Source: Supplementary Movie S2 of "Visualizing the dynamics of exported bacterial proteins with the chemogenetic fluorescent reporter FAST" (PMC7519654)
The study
The authors fuse FAST, a small protein tag that makes an added dye (fluorogen) fluoresce when it binds, to bacterial surface proteins, and test whether the tag can be used to follow them in live bacteria.

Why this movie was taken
It is the brightfield companion to a TIRF fluorescence time lapse (Movie S1). The bacteria are E. coli MG1655 carrying a plasmid for intimin-FAST (the outer-membrane anchoring part of intimin fused to FAST). They were taken from a stationary-phase culture and placed on an LB agarose gel pad at 37 °C with 40 µM HBRAA-3E, a fluorogen designed not to cross membranes. This file is a single brightfield panel with no fluorescence; the paper's brightfield images are reconstructed from z-stacks, and cells appear bright on grey. Frames are 5 min apart; the green clock runs from 0 to 380 min. No scale bar is given.

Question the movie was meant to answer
How do the bacteria behave over time on the pad with this fluorogen, as a reference for the matching fluorescence movie?

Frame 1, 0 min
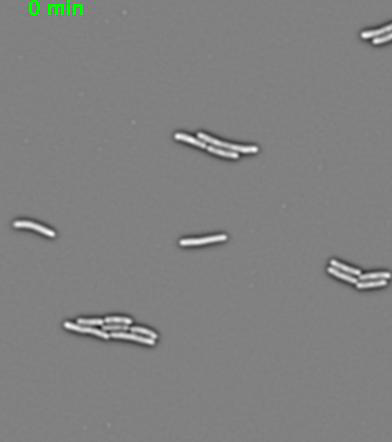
These are E. coli rods confined between agarose and glass, where growth should spread them as flat microcolonies. A rod elongates by inserting new peptidoglycan along its side wall while the outer membrane expands with it; FtsZ then organises a septum at mid-cell, and the two daughters stay in contact. The plasmid-encoded intimin anchor is inserted into the outer membrane by the BAM complex, placing FAST at the cell surface, where a fluorogen that does not cross membranes can reach it. Brightfield shows none of this labelling. It tests whether cells carrying the construct, with the dye present, grow and divide normally, and so how far growth might dilute or renew the tagged protein.

At clock zero the cells already look like growing cells rather than the short rods typical of stationary phase. Two solitary rods are long and slender, and other cells lie end to end and side by side in groups of three, four and six, as sister cells do after recent divisions. Within the six-cell group, two rods are clearly longer than their neighbours, so division is not synchronous. Probably the cells left lag on the pad before recording began, although some could have been deposited as clumps. Growth itself cannot be judged from one frame.

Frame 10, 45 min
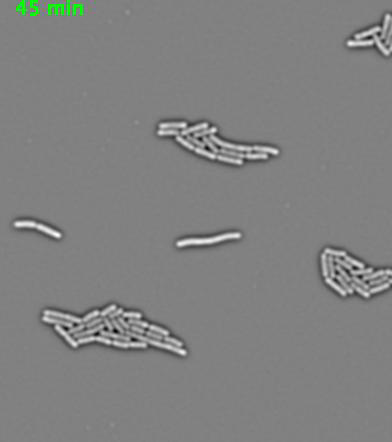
The clustered cells are in rapid growth, whereas the two solitary rods lag behind. The three-cell group reaches roughly a dozen or more cells and the six-cell group more than twenty, about a fourfold rise in number. The area they cover grows less, about 2.2- to 2.7-fold, because several cells were already constricting at the start and the daughters are shorter. That is a mass doubling time of roughly 32-40 min, brisk growth for cells leaving lag in LB at 37 °C, so construct and dye do not block growth or division in these cells. Without new synthesis, this growth would thin intimin-FAST about 2.5-fold per unit of envelope, though fourfold per cell.

As chains lengthen, pushing sisters pivot at their new poles and slide alongside each other, turning end-to-end files into folded, multi-row patches.

One solitary rod lengthens by roughly a third without visibly separating; the other gains about 14%, mostly in the first 20 min, and constricts near mid-cell by 10-15 min, its halves still in line. The earlier note therefore grouped these long rods too readily with the fast growers. Late exit from lag, stress or a heavier burden from the membrane protein could explain them; brightfield cannot distinguish these.

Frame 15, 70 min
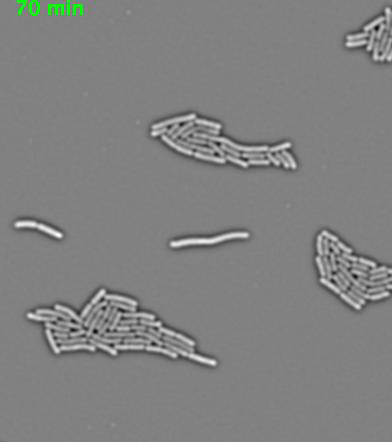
The microcolonies keep growing briskly, covering about 1.6-1.7 times the area after these 25 min (a doubling time of roughly 35 min), so neither nutrients nor the dye yet limit them strongly. Growth is now reshaping them mechanically. In the middle colony, paired cells at one tip first bend, then kink between 60 and 65 min, and by 70 min about four shorter cells fan out there. Elongating sisters probably compress one another against friction from the pad until the weak new-pole junctions give way. In the largest colony, a side-by-side block lies across its neighbours' axis and bulges the edge outward, forming a separate patch of alignment.

The two solitary rods now diverge. The unconstricted one lengthens by roughly a fifth to a quarter without visible division, so it makes envelope but seems blocked or delayed in septation. The constricted one barely grows and its halves stay in line, making simple late exit from lag less likely for it. Without growth, it would dilute intimin-FAST little, unlike the colonies.

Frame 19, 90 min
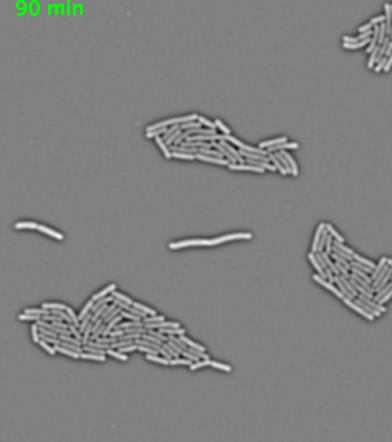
Growth is slowing across the field while division continues. The two fully visible colonies gain only about a third in area over 20 min, a doubling time near 50 min against the roughly 35 min read earlier. The longest solitary rod lengthens by only about 5%, still without a visible septum, and the constricted rod is unchanged. Because slowing affects the lone rod as well as the colonies, crowding alone is an unlikely cause. Depletion of preferred nutrients or oxygen under the pad, or stress from dye or light, could explain it. Any dilution of intimin-FAST by growth should slow too.

Division still reorganises the colonies. At the tip of the largest one, the protruding cell apparently divides, and between 85 and 90 min its daughters kink into a V, supporting the idea that new-pole junctions give way under compression. On the middle colony's upper edge, one daughter swings outward, while splayed cells at its tip realign side by side. In the largest colony, curved cells now bridge the crosswise block and its neighbours, leaving small gaps where their orientations mismatch.

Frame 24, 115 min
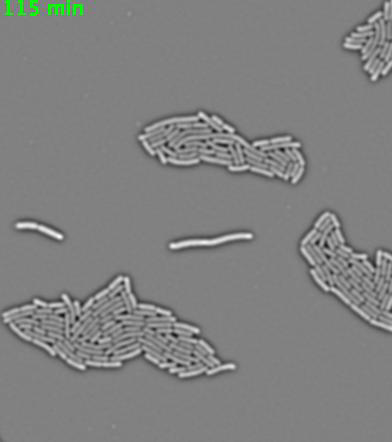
Growth keeps slowing in the colonies but has essentially stopped in the lone rods. Over 25 min the two fully visible colonies enlarge by only a fifth to a third, while the long solitary rod hardly lengthens and the constricted one is unchanged. Arrest in sparse cells while packed ones still grow points to cell-specific impairment, perhaps envelope or DNA stress, so the lone rod's earlier slowing is weaker evidence for a field-wide cause than the previous note suggested. Both rods keep their shape and contrast, so neither has obviously lysed.

The remaining growth still buckles colonies. In the largest one, cells squeezed in the notch beside the crosswise block swing outward by 105 min. At the block's apex, a neighbouring cell rotates upright against the projecting rod, and the gap beneath closes by 100 min, as expected if pressure drives cells into poorly packed spaces. The middle colony's tip cells first align side by side, then form an outward-pointing chevron by 115 min. Conversely, the V at the largest colony's tip opens, so kinks are not permanent.

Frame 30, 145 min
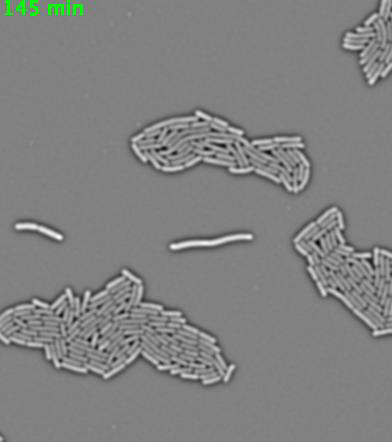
The colonies are still growing, but more slowly. The middle one enlarges by roughly 10-20% in 30 min, implying a doubling time of probably two hours or more, and both lone rods stay arrested without obvious lysis. Nutrient or oxygen limitation remains plausible, as does stress from dye or light. Any growth dilution of intimin-FAST is now slight, so a large fluorescence change here would need another cause, such as altered synthesis, turnover, dye access or bleaching.

Even this slow elongation keeps turning cells at the edges, where few neighbours hold them. In the largest colony, a cell at the apex of the crosswise block slides past the corner and tips over by 130-135 min, capping the block's end. Another cell swings upright in the notch, and the protruding tail cell pivots from nearly in line to crosswise. The lower edge also kinks outward. Inside the block, a few short, bright profiles beside gaps may be cells tilting out of plane under compression, but this single view cannot establish that.

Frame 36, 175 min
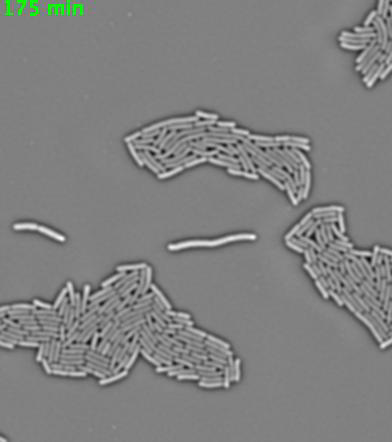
Growth recovers at about 160 min in lone rods and colonies together, so the arrest was reversible and the earlier suggestion of lasting, cell-specific impairment now looks too strong. Both lone rods hold their length until about 160 min, then lengthen tip to tip by roughly 6-8% by 175 min. The long one still shows no visible septum and the halves of the constricted one stay together, so envelope synthesis has resumed without completed division. Over the same 15 min the largest and right-hand colonies speed up from about 2% to about 4% expansion per 5 min; the middle colony follows less clearly. Such common timing points to relief of a limitation shared across the field, perhaps through adaptation, a shift to another nutrient, better oxygen supply or less dye or light stress, none of which brightfield reports.

The colonies' cells keep pushing outward and turning: the middle colony's lower tip sharpens and advances, and cells capping the largest colony's block swing across its apex. At that colony's tail, crosswise cells now lie side by side around the previously isolated one. In the right-hand colony, cells splay around a persistent gap, so growth opens packing defects as well as closing them.

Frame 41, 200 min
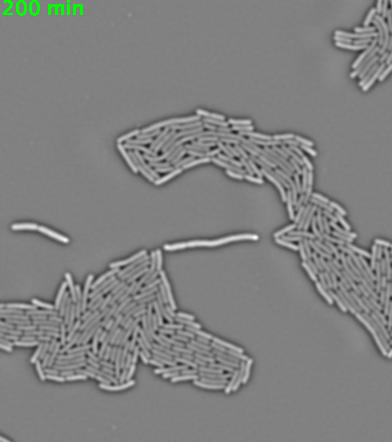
Growth now brings separate microcolonies into mechanical contact. The middle colony's advancing tip meets the right-hand colony by about 185 min, and cells on both sides reorient. The right-hand colony's capping cells tip from lying flat across its end to sloping outward, while cells at its exposed corner swing into a projecting V. Elongation probably transmits force across the new contact, although both fronts were already advancing and turning. Adhesion need not be involved, since the construct keeps intimin's membrane anchor and pushing alone could explain this.

Both lone rods keep elongating, by roughly 6-10% in 25 min, so their recovery is sustained. The long one now shows a faint narrowing toward one end at 200 min, possibly an off-centre septum, but its parts remain in line. The colonies still expand slowly, and the largest one's apex, where the capping cell tilts and upright neighbours protrude, nearly reaches this rod. Continued growth argues against lasting growth inhibition by the dye.

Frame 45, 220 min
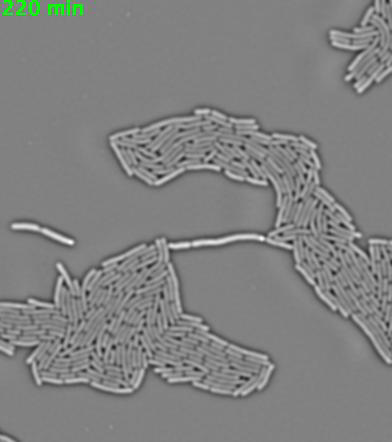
The long lone rod now appears to divide asymmetrically. The faint narrowing near its colony-facing end deepens into a distinct gap by 205 min and persists, setting off about a quarter of its length, so septation was delayed rather than permanently blocked. In other filamenting E. coli, restored division often releases a normal-sized cell from near one end, because Min oscillations and DNA-free gaps place FtsZ there; that probably applies here. The parts stay in line, so full separation is unproven. The constricted rod lengthens by roughly 8%, its halves still together.

The largest colony's apex reaches the long rod by about 205 min. The rod shifts ahead of it, more than it elongates, and meets the right-hand colony's V by 220 min, suggesting it is being pushed. Meanwhile, the narrow junction between the middle and right-hand colonies broadens as cells fill in. The largest colony's tail lengthens by roughly 10-15%; gaps open behind its crosswise caps, where aligned files push against turned cells.

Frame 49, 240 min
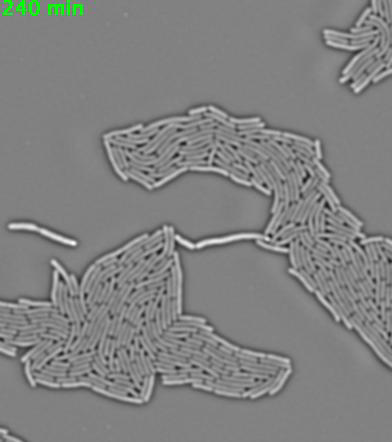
The two colonies now squeeze the long lone rod, which folds at its new division site. The largest colony's apex keeps advancing while the right-hand colony blocks the far end, and the rod itself lengthens by only a few percent. From about 225-230 min the short daughter tilts, and by 240 min the pair forms a clear V, while the long daughter keeps its gentle curve. Folding at the gap rather than along the body supports an off-centre septum with a weak new-pole junction, although the poles still touch. At the other end, the rod's tip wedges into the right-hand colony's V, whose lower cell slips beneath it and flattens.

The largest colony's tail lengthens by roughly 15%, so growth has not stalled. Its crosswise caps slant more, and the gaps behind them mostly close, probably because growing files fill them. The constricted rod gains about 8%, but its halves still stay together, so its separation remains delayed despite continued envelope growth.

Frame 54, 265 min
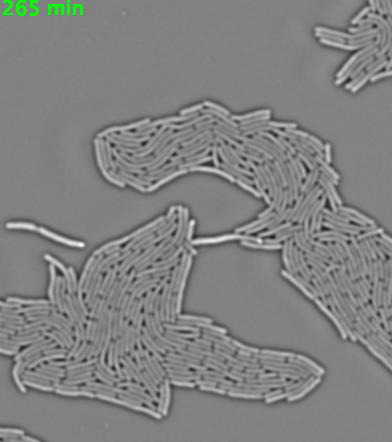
Squeezing by the colonies now closes the fold in the long rod. Its short daughter swings from the V to upright by about 255 min and lies against the largest colony's flank, while the long daughter stays crosswise and its near pole bears on that flank by 265 min. A cell just below this contact kinks outward. Such free rotation strengthens the case for completed division, although the poles remain adjacent. Neither daughter clearly lengthens. Cells of the right-hand colony fan out along the long daughter's other end, so advancing neighbours, more than its own growth, probably drive the fold.

The largest colony's tail lengthens by roughly a quarter. Its end cells swing back from crosswise toward the tail axis, making a pointed tip, as files push unequally behind them. The constricted rod gains about 12-15%, apparently mostly in its colony-facing half, so its halves may grow at different rates while still attached. Growth therefore continues, even quickening locally, with the dye present.

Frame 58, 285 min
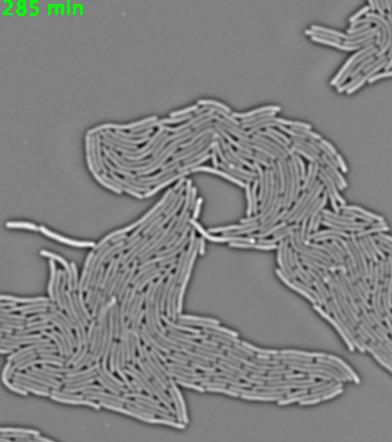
The largest colony's apex now runs into the middle colony's concave flank, making contact by 285 min and nearly enclosing the cell-free pocket between them. Its moving side carries one end of the long daughter along while the right-hand colony holds the other, so from 275 min the rod bends into an elbow without clearly lengthening. Outside forces, not its own growth, therefore probably bend its wall. The kinked cell below swings flat along the flank, and edge cells across the pocket turn upright.

Within all three colonies, bright cell ends or spots appear from about 270-275 min and several persist. Cells there are probably tilting or climbing over neighbours as in-plane pressure builds, the first step toward a second layer, though brightfield cannot confirm it.

The constricted rod gains about 13%, almost all in its colony-facing half, whose tip touches the largest colony by 285 min. This supports unequal growth of halves still joined. The tail lengthens by about a quarter, so growth continues with the dye present.

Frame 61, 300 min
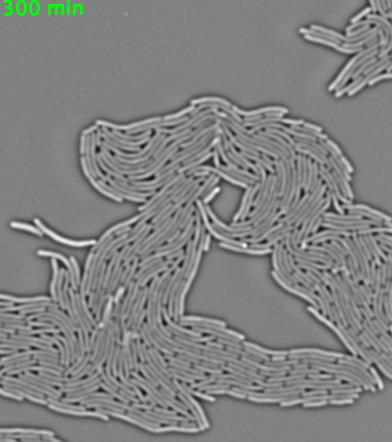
The constricted lone rod finally separates: by 290 min its halves are offset, and by 300 min their inner poles overlap side by side. Septation therefore probably finished well after constriction began. The colony-facing daughter, still elongating between the colony and its sister, could have generated the push that broke the junction.

The largest colony's apex now drives into the middle colony's flank. Between 290 and 300 min the narrow contact broadens, and cells on both sides align into nearly continuous files across the boundary, as expected if compression orients them. The enclosed pocket shrinks; the short daughter tips into it, while the long daughter's elbow relaxes into a smoother curve as neighbours bend alongside. The tail also reaches the right-hand colony by about 300 min, closing off a second, larger pocket.

Within the largest colony, the bright spot grows into a line of rod-shaped cells, strengthening the case that cells are climbing over neighbours into a second layer.

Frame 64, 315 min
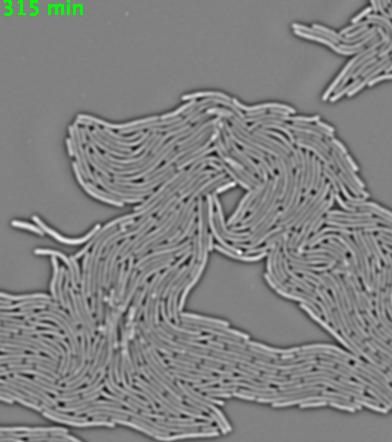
The colonies now release in-plane pressure by moving cells out of the monolayer at several sites. In the largest colony, the single line of raised rods becomes two ragged lines of overlapping bright segments by 310-315 min. A second patch appears faintly at the boundary with the middle colony by 305 min and elongates, where the largest colony's apex drives in. In other E. coli microcolonies under agarose, cells often leave the layer where colliding colonies meet (PMC4208374). Out-of-plane escape where files converge fits buckling better than random tilting, although one focal view cannot show height.

Growth continues in the plane too: the middle colony spans about a tenth more, partly because the apex wedges its lobes apart. The apex pocket shrinks, and the short daughter turns until it bridges the pocket's edge. The tail's end cells slant along the right-hand colony's flank, broadening the contact.

The constricted rod's colony-facing daughter gains perhaps 10%, and its colony-facing end curls up along the largest colony's flank. The advancing flank probably bends it, while its sister hardly moves.

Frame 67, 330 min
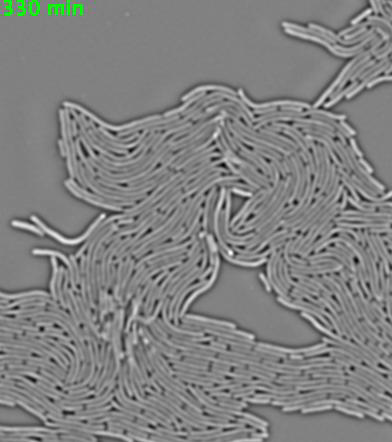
Expansion now creates new contacts between colonies, while crowded cells keep leaving the monolayer. The pointed tip of the colony beyond the middle one touches its outer edge by 330 min. From the other side, a further colony meets the largest one's lower edge by about 325 min, while the largest colony's own lower corner pushes out beneath its tail, leaving only a narrow wedge between them. The middle colony spans roughly 8% more in 15 min, so dense contact has not stopped growth.

In the largest colony, the raised lines lengthen by 325 min and broaden into a patch of overlapping segments. A bright spot also appears on this colony's flank by 325 min, followed by a broad bright segment at 330 min, where it presses on the middle colony's curved lobe. Cells are probably buckling upward there too.

The larger pocket shrinks, yet an edge cell of the right-hand colony splays into it, as expected on an unsupported side. The short daughter rotates mostly by 320 min without clear lengthening, so its neighbours probably turn it. The constricted rod's curved daughter gains perhaps 10% as its end follows the flank; its sister stays still.

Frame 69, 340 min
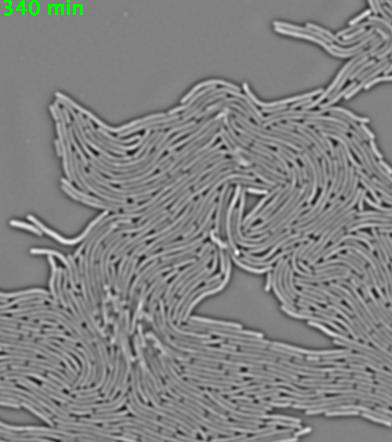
Growth keeps driving the packed colonies into one another, probably faster than the earlier two-hour estimate: the middle colony spans roughly a tenth more in 10 min, although part of that is the wedging apex. The newly touching tip from the colony beyond broadens into a side-by-side contact, as the middle colony's edge cells swing to align with it. The largest colony's lower corner advances about two cell lengths beneath its own tail, so files there slide past each other, and the larger pocket narrows.

Stress does not release in the same way everywhere. The main raised patch gains more disordered segments, but at the apex boundary bright segments shorten or fade by 340 min, and the broad one on the flank becomes a thin, kinked pair lying crosswise. Raised cells there may be reorienting or sinking back, so the earlier notes' steady progression to a second layer looks too simple at these sites. A dark gap also elongates between the middle colony's bent files, probably where they shear past each other.

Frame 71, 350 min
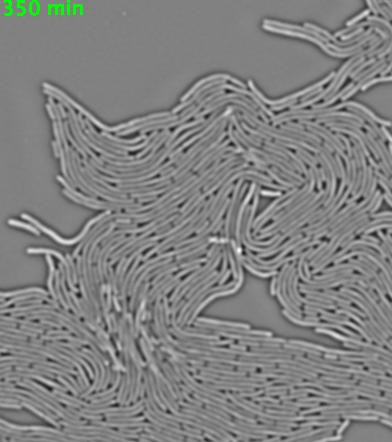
The packed cells still grow fast enough to strain the whole sheet. Along the fused colonies' outer edge, the span from the middle colony's free corner to its contact with the colony beyond lengthens by about a tenth in 10 min, a second sign that the two-hour doubling estimate no longer holds. The wedge between the largest colony's lower corner and its tail nearly closes by 345 min and is gone by 350 min, so this lobe rejoins its own colony while its end advances beyond one cell length.

Raised cells now become more ordered. In the main patch, scattered segments line up with the files below and extend along them, probably because growth and flow in the underlying layer comb them. On the flank, the kinked pair straightens into a crosswise row, so those cells have not sunk back as I suggested. The prominent gap between the middle colony's files breaks into smaller ones, so it was transient.

The constricted rod's curved daughter gains perhaps 8%, sliding past its nearly still sister.

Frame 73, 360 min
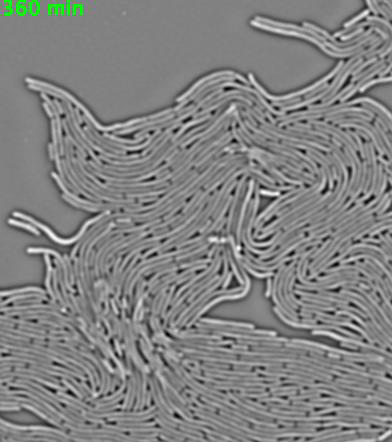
Crowding now renews out-of-plane escape where the largest and middle colonies press together. At the apex boundary, the raised patch that had faded by 340 min broadens at 355 min and persists as a hazy area with a short line of bright spots, so any sinking back there was temporary. Cells there are probably tilted or overlapping. The main patch also spreads into the dense files beside it, whereas the crosswise row on the flank hardly changes, so escape continues mainly where growing files converge.

Growth still widens the sheet: the middle colony's outer edge, from its free corner to the contact beyond, gains roughly another 8-10%, and the largest colony's lower corner advances more than a cell length beneath its tail. At the larger pocket, the flank's edge cells sharpen into an elbow and narrow its neck, while an opposing cell tips into the open space.

The constricted rod's curved daughter gains perhaps 8-10%, its new pole nearly drawing level with its sister's far end. That sister still barely moves or lengthens, so their growth difference outlasts separation.

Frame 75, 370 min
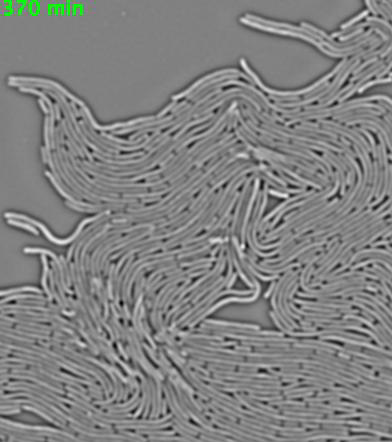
Growth now seals the larger pocket: by 365 min the right-hand colony has nearly closed the slit between its lower edge and the largest colony's tail, and by 370 min the two meet along most of it. At the opposite neck, the flank's elbow advances and the opposing cell tips further across, roughly halving the opening. Cells facing the pocket lack support on that side, so surrounding growth probably drives them inward.

The sheet also expands outward. At the middle colony's free corner, side-by-side cells swing from sloping to nearly straight outward and form a longer, sharper tip, probably pushed by the files behind them.

In the main raised patch, segments align along the converging files and extend further into the tail, supporting combing by the layer beneath. The apex patch persists and elongates, while the crosswise row changes little.

The constricted rod's curved daughter gains perhaps 8%, drawing its new pole level with or just past its sister's far end. That sister still shows little growth, so the dye has not stopped growth generally, but individual cells still differ.

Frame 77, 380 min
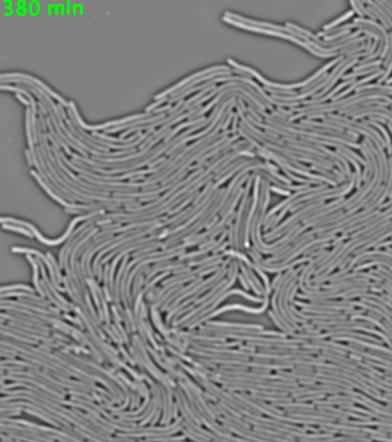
Raised patches fade at several sites at once in the last interval, so a lasting second layer is not established there. At the apex boundary, the hazy raised patch persists to 375 min, then resolves into files and short segments by 380 min. The flank's crosswise row gives way to a single bent, oblique bright cell, and a bright spot at the middle colony's kink also vanishes. Cells may be dropping back into line, but three separate sites change within 5 min while contrast falls over the whole field, so a focus shift probably contributes. The main patch adds bright segments beside the tail by 375 min and keeps them, suggesting that escape continues there.

Growth still pushes the sheet outward: the middle colony's free corner leaves the field by 375 min. The largest colony's flank elbow advances steadily until it meets the opposing colony, apparently sealing the pocket's neck. Behind it, cells fill one triangular gap while two bent edge cells separate and open another, so packing still rearranges.

The constricted rod's curved daughter reaches beyond the field, preventing another length estimate. By the end, most cells have tolerated the fluorogen well enough to keep growing after the mid-movie slowdown, so growth probably continues to dilute intimin-FAST unless synthesis replaces it.

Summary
E. coli rods confined under agarose elongate by inserting side-wall peptidoglycan, divide at septa, and build flat microcolonies whose growth pushes on neighbours. Clustered cells roughly quadrupled in number by 45 min, while their area doubled about every 35 min until 70 min. Growth then slowed steadily to about 155 min, to a doubling time near two hours, and two lone rods virtually stopped. From about 160 min the lone rods and at least two colonies sped up together, which points to relief of a shared limitation. The lone rods divided late: the long one asymmetrically from about 205 min, the constricted one by 290-300 min. By about 250-345 min the cell layer doubled roughly every 60-90 min. Colonies collided from 185 min, bent the long rod's daughter, and fused around pockets that were nearly filled or sealed by 380 min. From about 270 min, bright segments suggest cells tilting or climbing over neighbours; some patches later faded.

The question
The movie answers clearly how these bacteria behave: most survive, grow and divide on the pad with the fluorogen (compare 0 min with 45, 145, 265 and 380 min), but neither constantly nor uniformly. It cannot assign the slowdown to dye, intimin-FAST, light or nutrients, because no dye-free or plasmid-free control is shown. Growth also slows, and then nearly stops, in the companion movie with HBR-3,5DM (Movie S4), so slowing is not peculiar to HBRAA-3E, though starting density differs. As a reference for Movie S1 it is informative: colony fluorescence there is barely above background during the fastest growth, rises from about 90 to 195 min, with a marked step at 155-165 min, and then roughly levels off. Signal thus builds while dilution is slow and later holds against renewed growth, as expected if synthesis or labelling outpaces dilution, then balances it; brightfield cannot separate these. Raised cells (clearest at 330 min) may leave the TIRF layer.

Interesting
First, many colony cells look longer at 330-380 min than at 145 min, with fewer visible septa. Elongation may outpace division, through envelope or DNA stress or changed nutrients. I am moderately sure, since tight packing can hide septa. Membrane and nucleoid dyes, an SOS reporter, and controls without dye or plasmid would test this.

Second, the constricted rod's daughters differ: the colony-facing one grows into a long, curved filament by 330 min, while its sister barely grows. I am confident of the difference, less of its cause. Unequal inheritance of damage, plasmid or membrane-protein load is possible; tracking many sister pairs with plasmid and intimin-FAST reporters would test it.

Third, raised patches appear where files converge or colonies collide, as in other E. coli microcolonies (PMC4208374). Some fade at 340 and 380 min. The first fading comes without a loss of overall contrast, so reversible buckling is plausible; the second coincides with a field-wide contrast drop and may be largely focus. Confocal z-stacks on pads of different stiffness would tell.

